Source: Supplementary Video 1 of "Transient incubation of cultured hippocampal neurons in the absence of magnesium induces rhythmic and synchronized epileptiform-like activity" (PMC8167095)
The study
The authors expose primary cultures of hippocampal neurons from Wistar rat embryos (15 days in vitro) to a magnesium-free salt solution for a limited time, as an in vitro model of status epilepticus, then return them to magnesium-containing solution. They examine neuronal activity with calcium imaging and whole-cell recordings.

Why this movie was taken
It is a representative experiment of the single-cell calcium imaging. Cells are loaded with the calcium indicator Fluo-4 (green, brighter when intracellular calcium rises) and filmed at 37 °C on a spinning disk microscope with a 20x objective. Single panel. The printed label gives the bathing solution; it reads "2mM Mg2+" (control solution) in the first and last frames. Protocol of the matching figure: 3 min in control solution, magnesium-free solution until 30 min, then control solution for 15 min. Images were taken every 10 s during baseline and every 3 s afterwards; no clock is visible in the frames seen, and it is unsure whether the movie keeps every image. Scale bar 50 µm.

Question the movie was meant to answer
Does Fluo-4 fluorescence in the neurons change over the recording and with the solution changes, in which cells, and how do the cells compare in timing?

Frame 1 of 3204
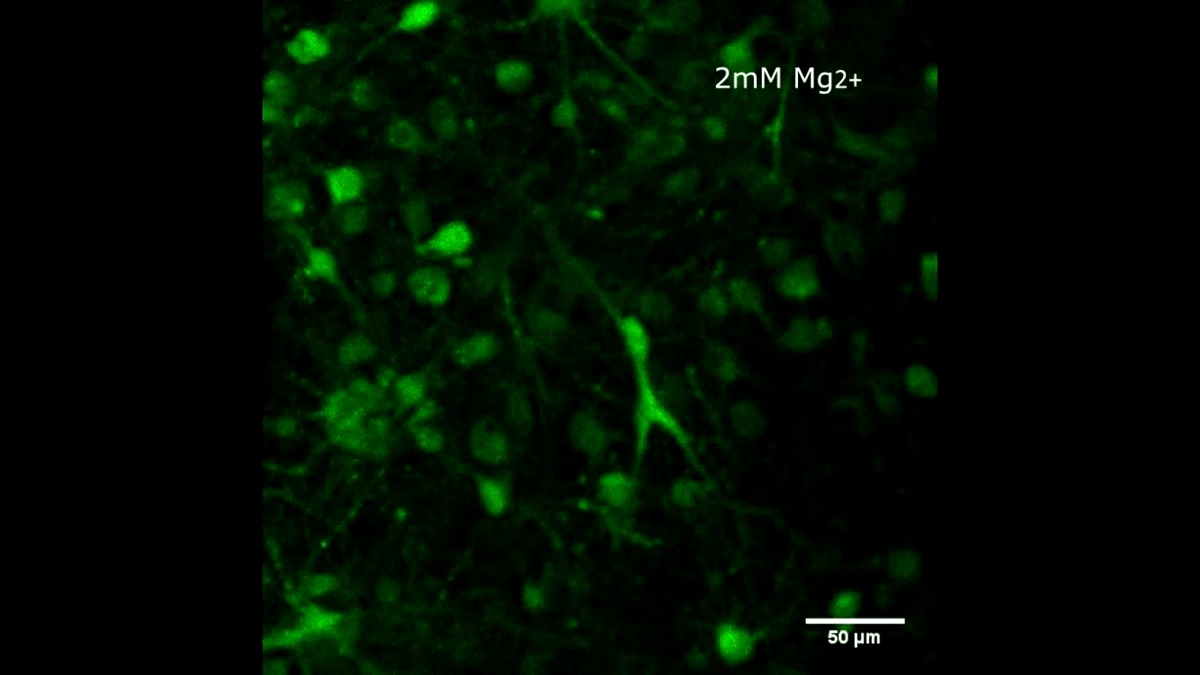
This is a living network of hippocampal neurons, dissociated from rat embryos and grown for 15 days, long enough in such cultures for dendrites, axons and working synapses to form. Rounded and tapering cell bodies, mostly about 11–20 µm across, lie among fine neurites, and one elongated neuron extends a thick process that forks. Some dim, flat or ragged profiles may be glia, clumped cells or neurons out of focus; Fluo-4 loads them all and does not identify cell type.

Neurons in such networks excite one another through glutamate, while GABAergic interneurons restrain them. Near resting voltage, extracellular Mg2+ plugs the NMDA receptor channel. Removing it should let NMDA receptors prolong excitation and also make membranes easier to fire, so activity may spread through recurrent synapses. Calcium would then enter through NMDA receptors and voltage-gated channels and raise Fluo-4 fluorescence. The experiment asks whether cells respond together, and whether restoring Mg2+ stops it.

Now the network is in 2 mM Mg2+, with the block in place. Fluo-4 signal already differs greatly between cell bodies, but dye loading, thickness and focus could explain this as well as resting calcium. One frame cannot show whether any cell is firing; each cell must be compared with its own baseline.

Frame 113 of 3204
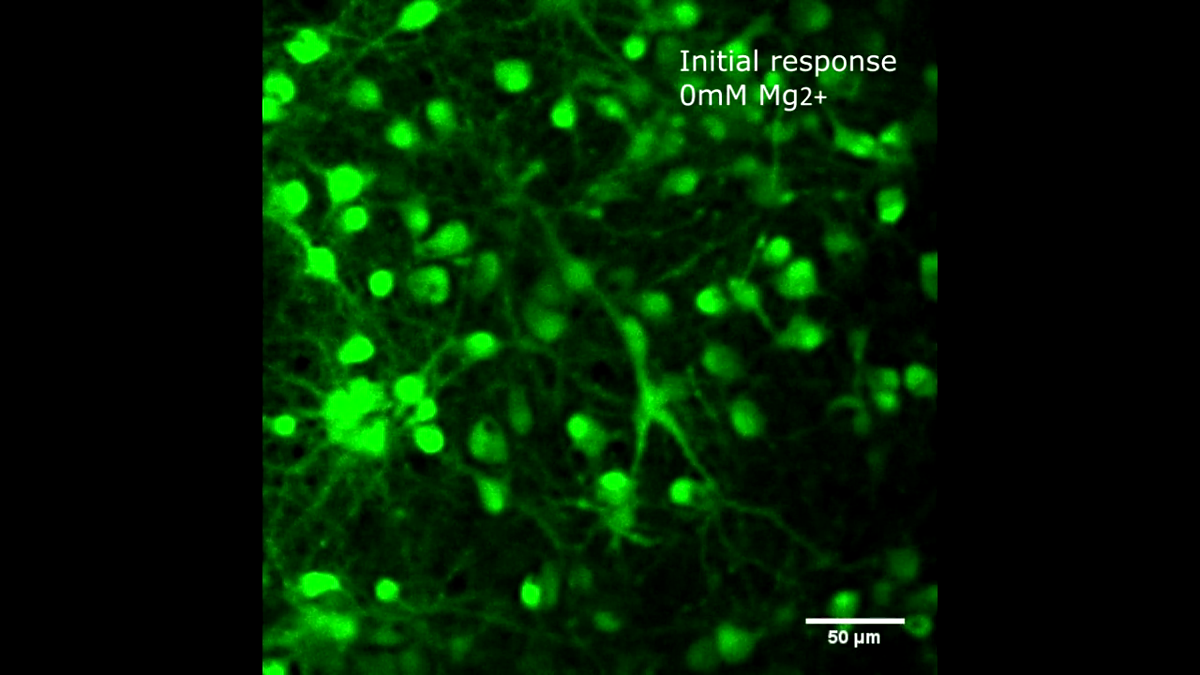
Removing Mg2+ has tipped the network into shared, strong activation. The cells hold fairly steady in control solution; around the switch many small cell bodies rise sharply together, several to four or more times their resting signal, then fall nearly to baseline. A second, larger rise then recruits most of the field, including fine neurites, and this time calcium stays up. The brief first rise looks like a network burst that ended, and the larger one like activity that recurrent glutamate synapses sustain or rapidly repeat, with unblocked NMDA receptors probably prolonging each depolarization. Fluo-4 cannot separate NMDA entry from spike-driven entry.

Recruitment is uneven. Small round cells that were dim at rest now rank among the brightest and saturate, while the teardrop-shaped cell and the forked neuron rise only modestly and mostly at the peak, so resting brightness does not predict response. These two may be poorly connected, damaged or non-neuronal. The large clump climbs after its neighbours in both rises, perhaps because it is recruited later or includes glia responding more slowly to released glutamate. Saturated display hides true amplitudes, and field-wide brightness shifts make small changes in the weak responders uncertain.

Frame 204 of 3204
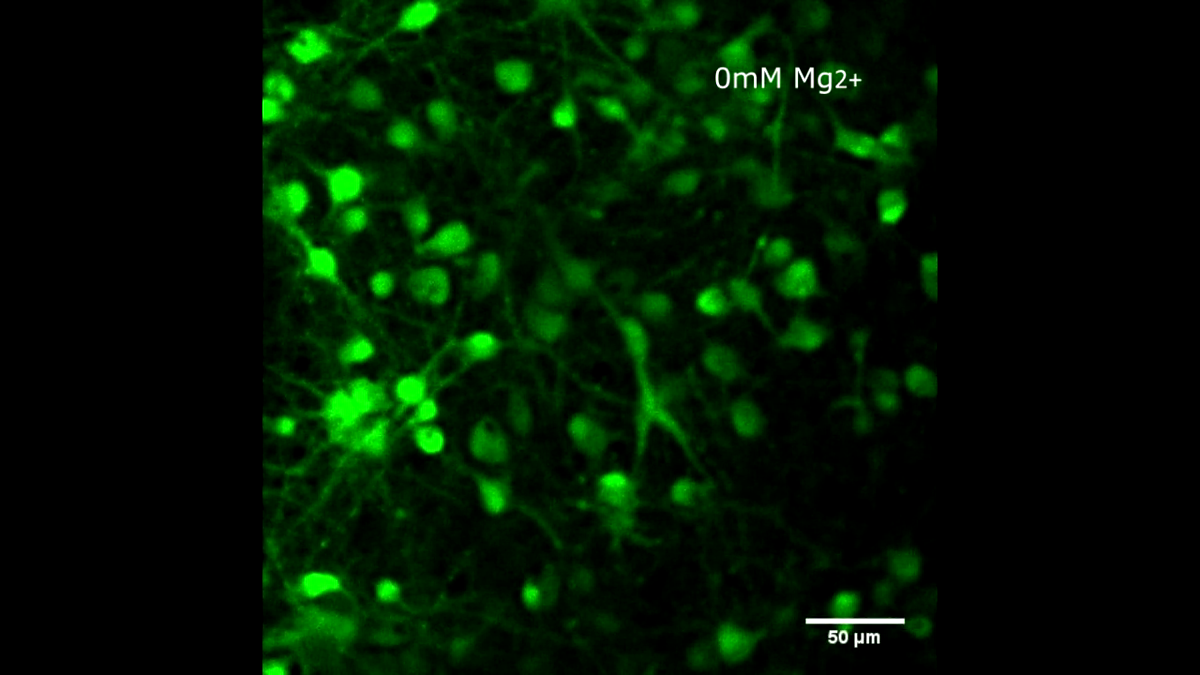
The network's first large discharge is winding down although Mg²⁺ is still absent, so an unblocked NMDA receptor alone does not hold calcium at its peak. Calcium falls gradually in many responders over a little more than 1 min, if every image of the protocol was kept at an even rate of about 0.8 s per frame. Small round cells begin to fall early, the clump stays close to display saturation, and fine neurites lose signal too. The teardrop cell and forked neuron change comparatively little, which argues against bleaching as the whole cause. At the very end every cell dims by about a quarter in one step, responders and non-responders alike; that is a change in illumination or focus, not calcium.

Such slow decay outlasts recovery from a single burst in most neurons, so firing is probably tapering rather than stopping at once. Likely brakes are transmitter depletion, calcium-activated K⁺ channels and NMDA receptor inactivation, while membrane pumps, Na⁺/Ca²⁺ exchange and organelles clear calcium. Mitochondria releasing stored calcium could prolong the tail. No new synchronous burst appears.

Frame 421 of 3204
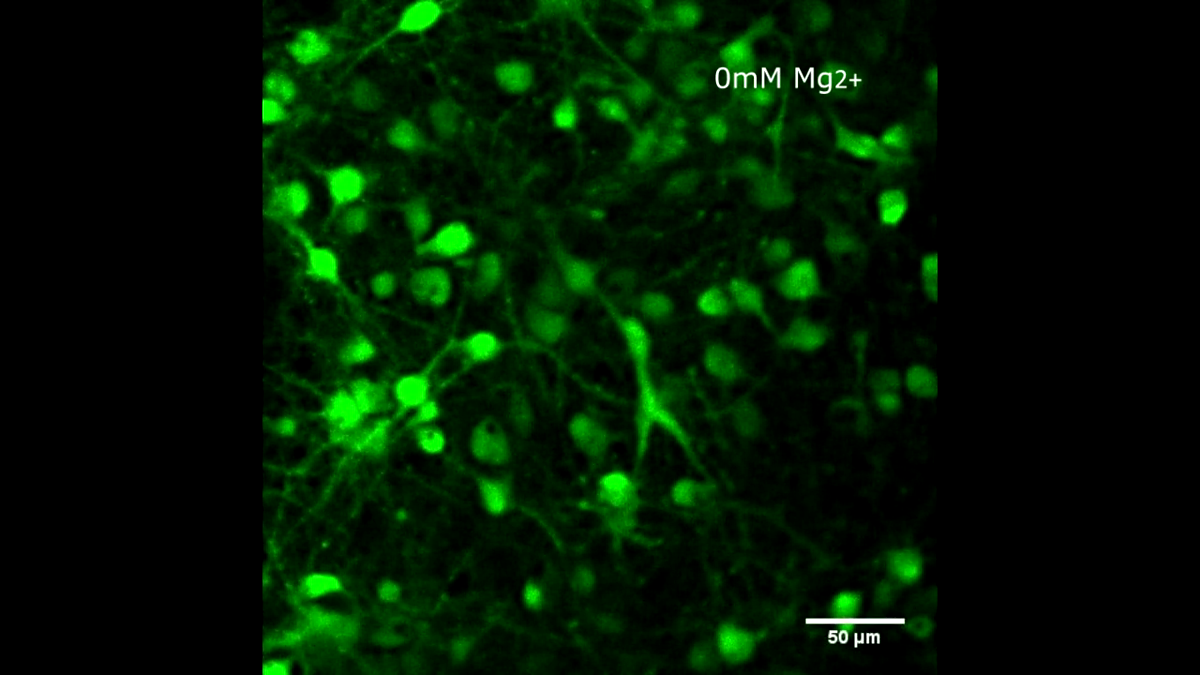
The network has moved from one shared discharge to diverging calcium states, still without Mg²⁺. Small round cells that led the first surge keep falling for roughly the first minute, then hover at a plateau that stays about two to four times their control signal; the clump hardly eases and also stays far above control. Partway through, several round cells rise weakly together and fall again, so the network is not wholly silent. Meanwhile the teardrop cell, the forked neuron, the stellate cell beside it and the round cell below the forked neuron climb slowly without a sharp onset, so these cells are not simply unresponsive.

The raised plateau suggests that entry has not returned to its control rate, although pumps and exchangers have cleared most of the surge. The slow risers may be taking calcium in slightly faster than they pump it out, through low-level NMDA or voltage-gated entry, or they may be glia or stressed cells. Opposite trends in neighbours rule out bleaching alone, though slow changes in illumination or focus may contribute. No burst of the earlier size appears in this interval of nearly 3 min.

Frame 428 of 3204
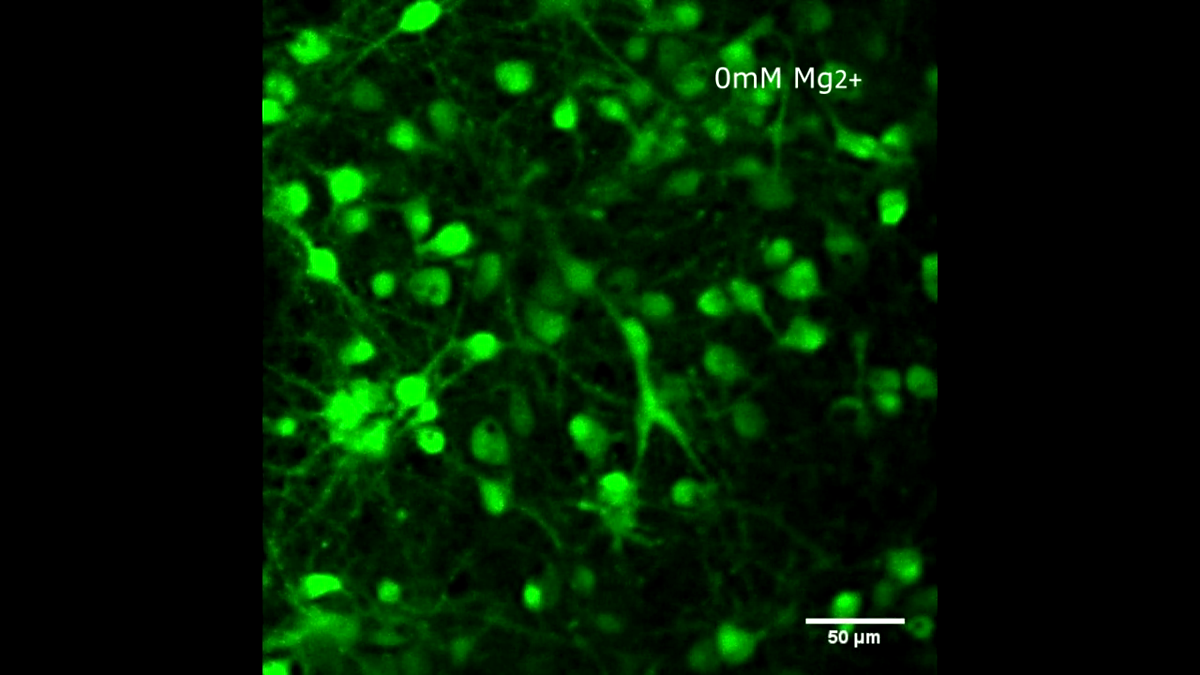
The network fires together again, its first clear synchronous burst since the long discharge faded, so the quiet spell was a recovery period rather than lasting exhaustion. Small round cells across the field, including several that had settled at a low plateau, gain calcium together with the clump and its surrounding neurites. Most of the rise comes in the first half of this short interval, perhaps within one or two 3 s images, and then holds. That abruptness suits a volley through recurrent glutamate synapses, with Mg²⁺-free NMDA receptors probably prolonging it. Refilled vesicles and fading K⁺ currents may have made the network excitable again.

The rise looks smaller than the first surge. The forked neuron hardly changes, which argues against a focus or illumination jump and suggests its slow climb is separate from network firing; the teardrop cell is too near saturation to judge. The clump now rises with its neighbours, which weakens my idea that slow glia explained its late peak and favours closely packed, connected neurons.

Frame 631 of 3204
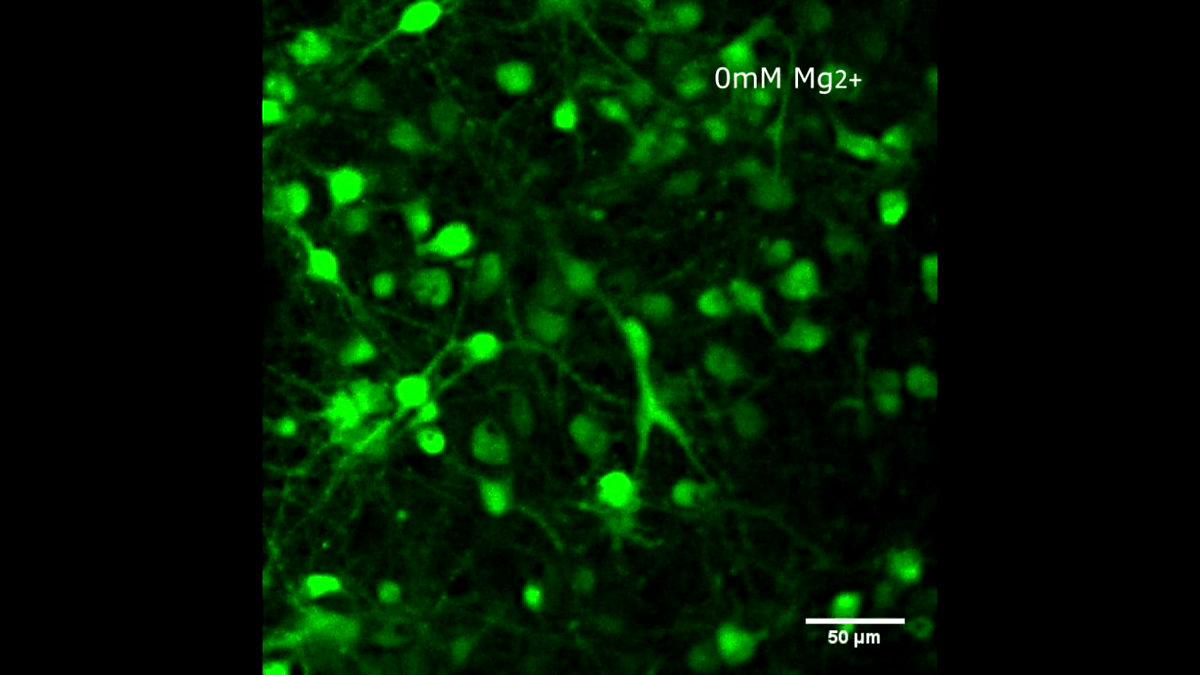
The network has shifted from one isolated discharge to intermittent bursting, still without Mg²⁺. Calcium in the small round neurons falls within roughly 15 s of the last burst, then two briefer volleys follow about 45 s apart. The pair of overlapping bodies right of the clump joins both, while one of the two round cells near the teardrop cell rises only weakly in the first, so cells do not join every event equally. Toward the end several round cells drift upward more slowly. Probably each volley ends as vesicles deplete and K⁺ currents grow, and another follows once they recover.

One cell below the forked neuron behaves differently: it was already climbing, creeps further upward and saturates the display by the middle of the interval, then stays there while its neighbours return to their plateau. This suggests sustained entry or failing clearance, possibly early calcium overload; its apparent widening may be swelling or just display saturation. A fine beaded process above the stellate cell lights up within about 10 s of the first burst, as cell bodies are already dimming, and stays lit for roughly half a minute. That delay suggests a glial branch releasing stored calcium, though a dendrite with a local signal remains possible.

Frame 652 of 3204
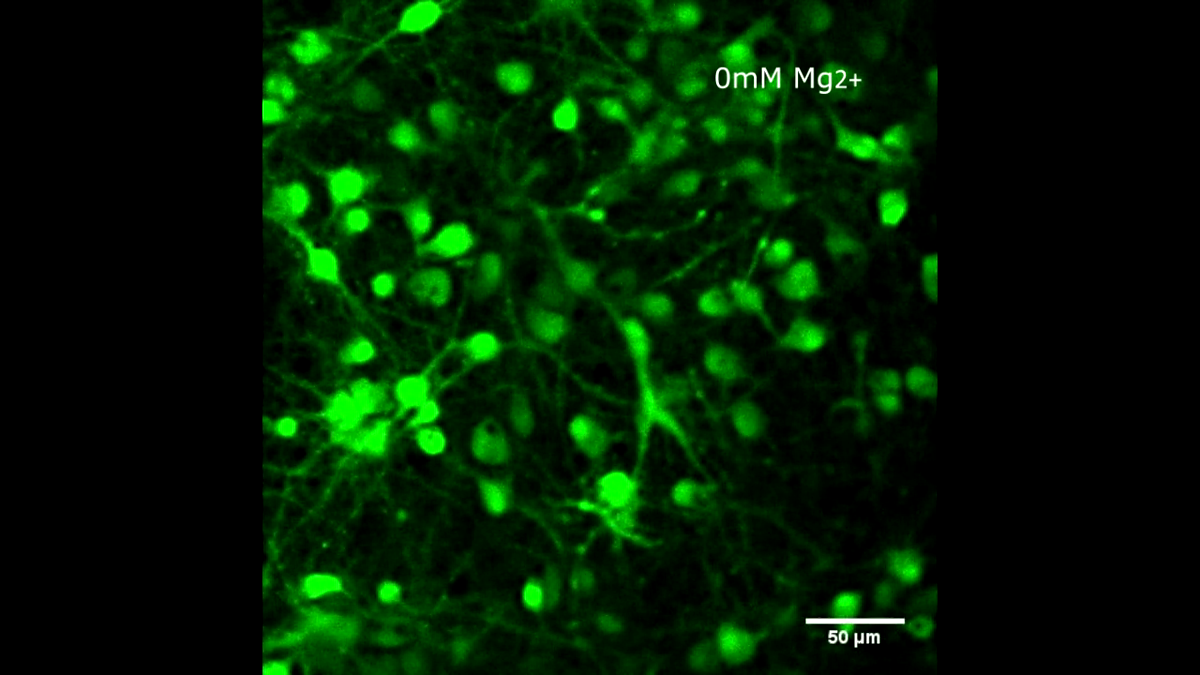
The network fires another synchronous volley without Mg²⁺, and a slower calcium signal follows in fine processes. Small round neurons, the lower clump and lower-left cells gain calcium first, within about one image of each other, and the overlapping pair right of the clump joins again, mainly through one of its bodies. The round cells reach the display limit, a fuller response than in the two preceding brief volleys, so the strength of recruitment changes from burst to burst, perhaps with how far each cell has recovered. By the end many cells have begun to ease.

As the cell bodies level off, ragged processes beneath the persistently bright cell and then beaded branches above the stellate cell light up progressively. This lag, about 3–7 s, suggests astrocyte processes releasing stored calcium in response to glutamate, as known from other work, though dendrites with slow local entry remain possible. Their selective, late onset argues against focus shift. The branches beneath the bright cell may belong to an underlying glial cell, so its earlier widening need not mean swelling. The forked neuron again barely responds.

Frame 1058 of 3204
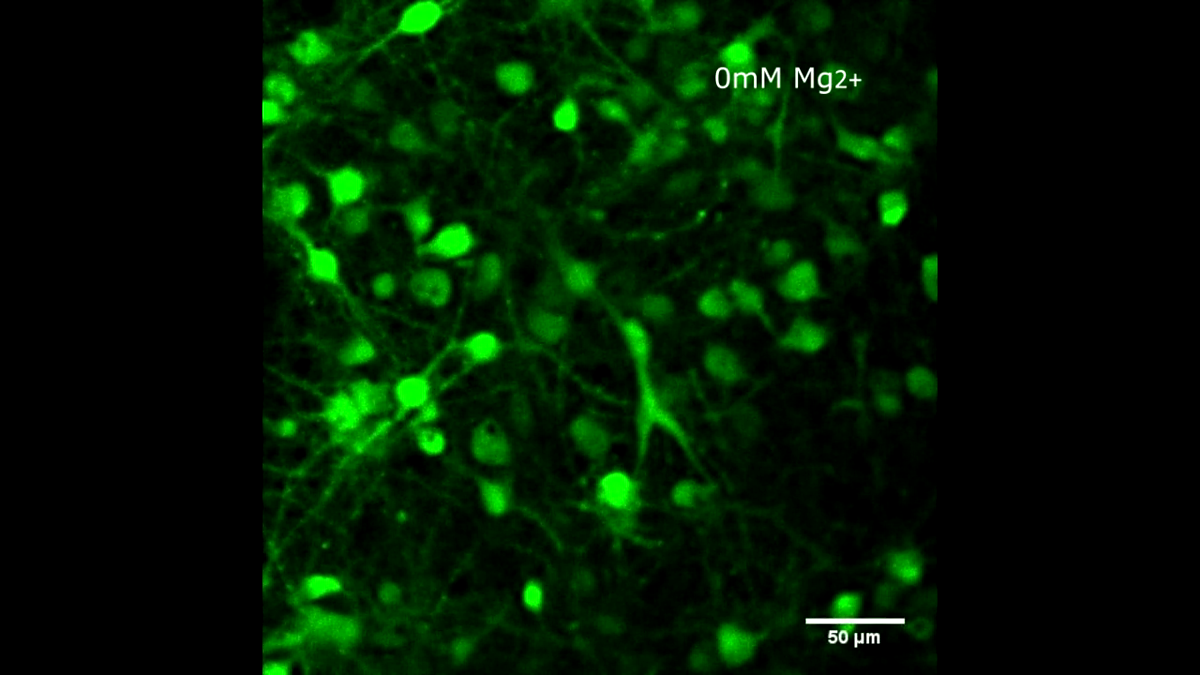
The network keeps firing shared volleys without Mg²⁺ over nearly 5.5 min. After the last volley clears, three more follow at roughly 1.5 min spacing: a moderate one, a full one that recruits the round cells, the overlapping pair and the lower clump, and a weaker one. Each fades within about 20 s. Between them the round neurons return to a plateau that remains about two to four times their control signal, so pumps and exchangers clear each volley without restoring rest. The lower clump's plateau drifts down, uncovering straight neurites that cross it. Vesicle refilling and fading K⁺ currents probably set the wait.

Fine processes keep other timing. The branches beneath the persistently bright cell light up about half a minute before the full volley, stay nearly silent during it, and light up again roughly 10–15 s after the weak one. Beaded branches above the stellate cell and below the forked neuron follow the full volley by several seconds, and a thin process among the neurons to the right stays lit for more than 2 min. Such separate signals favour glial store release, though local dendritic entry remains possible.

The persistently bright cell never recovers, and an oval cell well below it climbs to saturation too, which fits sustained entry or failed clearance. The forked neuron stays fairly steady.

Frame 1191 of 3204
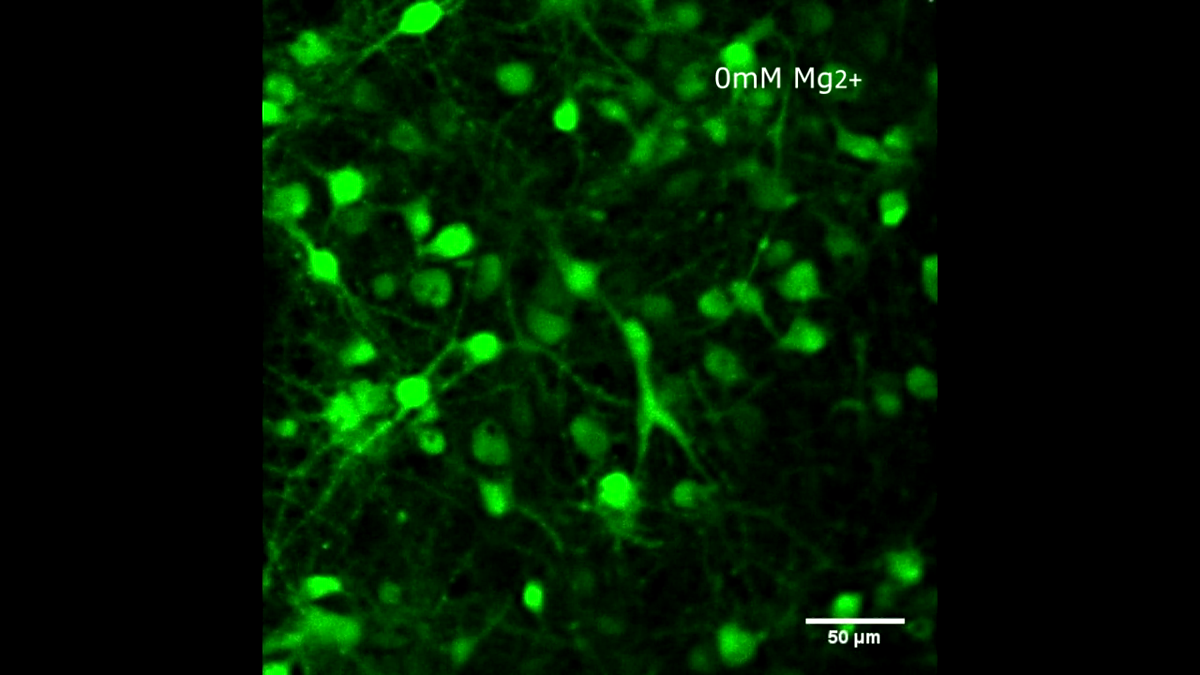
The network fires one brief synchronous volley and recovers quickly, still without Mg²⁺. Small round neurons scattered across the field, the clump and part of the overlapping pair gain calcium together from their plateau, nearly 1.5 min after the previous volley began, and within roughly 20 s most are back near their starting signal. That is faster than the first discharge faded, so these cells still clear calcium well, though not down to their control level, and vesicle depletion and K⁺ currents probably end each volley sooner.

As the cell bodies recover, fine processes light up about 10 s behind them: branches beside the persistently bright cell, a beaded branch near the forked neuron and the arbor below it. A thin process among the neurons to the right comes on at about the same time and stays lit for roughly a minute. The stellate cell rises more slowly still, climbing over most of a minute after the volley is over. This repeated lag strengthens the case for astrocytes releasing stored calcium after neuronal glutamate release, though slow dendritic entry remains possible. The forked neuron again barely responds.

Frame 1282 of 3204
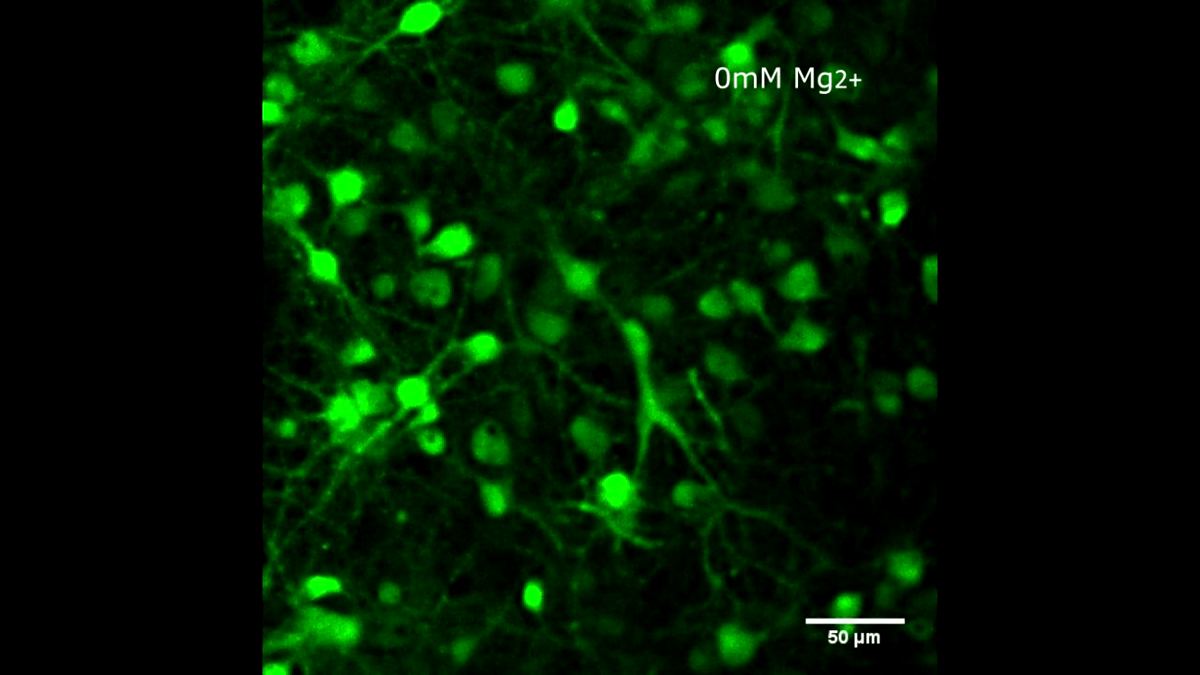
The network fires another short volley without Mg²⁺ after at least about 45 s of low neuronal calcium, then clears it within roughly 12 s. Small round neurons, the clump and the overlapping pair rise together and most return to their pre-burst level. One small body wedged against the bright cell right of the clump stays raised, so clearance or firing still differs between neighbours. Discharge and recovery now look alike from one volley to the next, as expected if vesicle refilling and K⁺ current decay set the wait.

Between volleys, separate fine branches light up in turn, including one above the stellate cell. After the volley, branches under the persistently bright cell, a straight process beside the forked neuron and a spreading arbor below it carry calcium as cell bodies recover. This again favours astrocyte store release. The arbor, however, appears to continue from the forked neuron's right branch, so that cell may itself be glial, or its dendrites may be signalling locally; a crossing process could look the same.

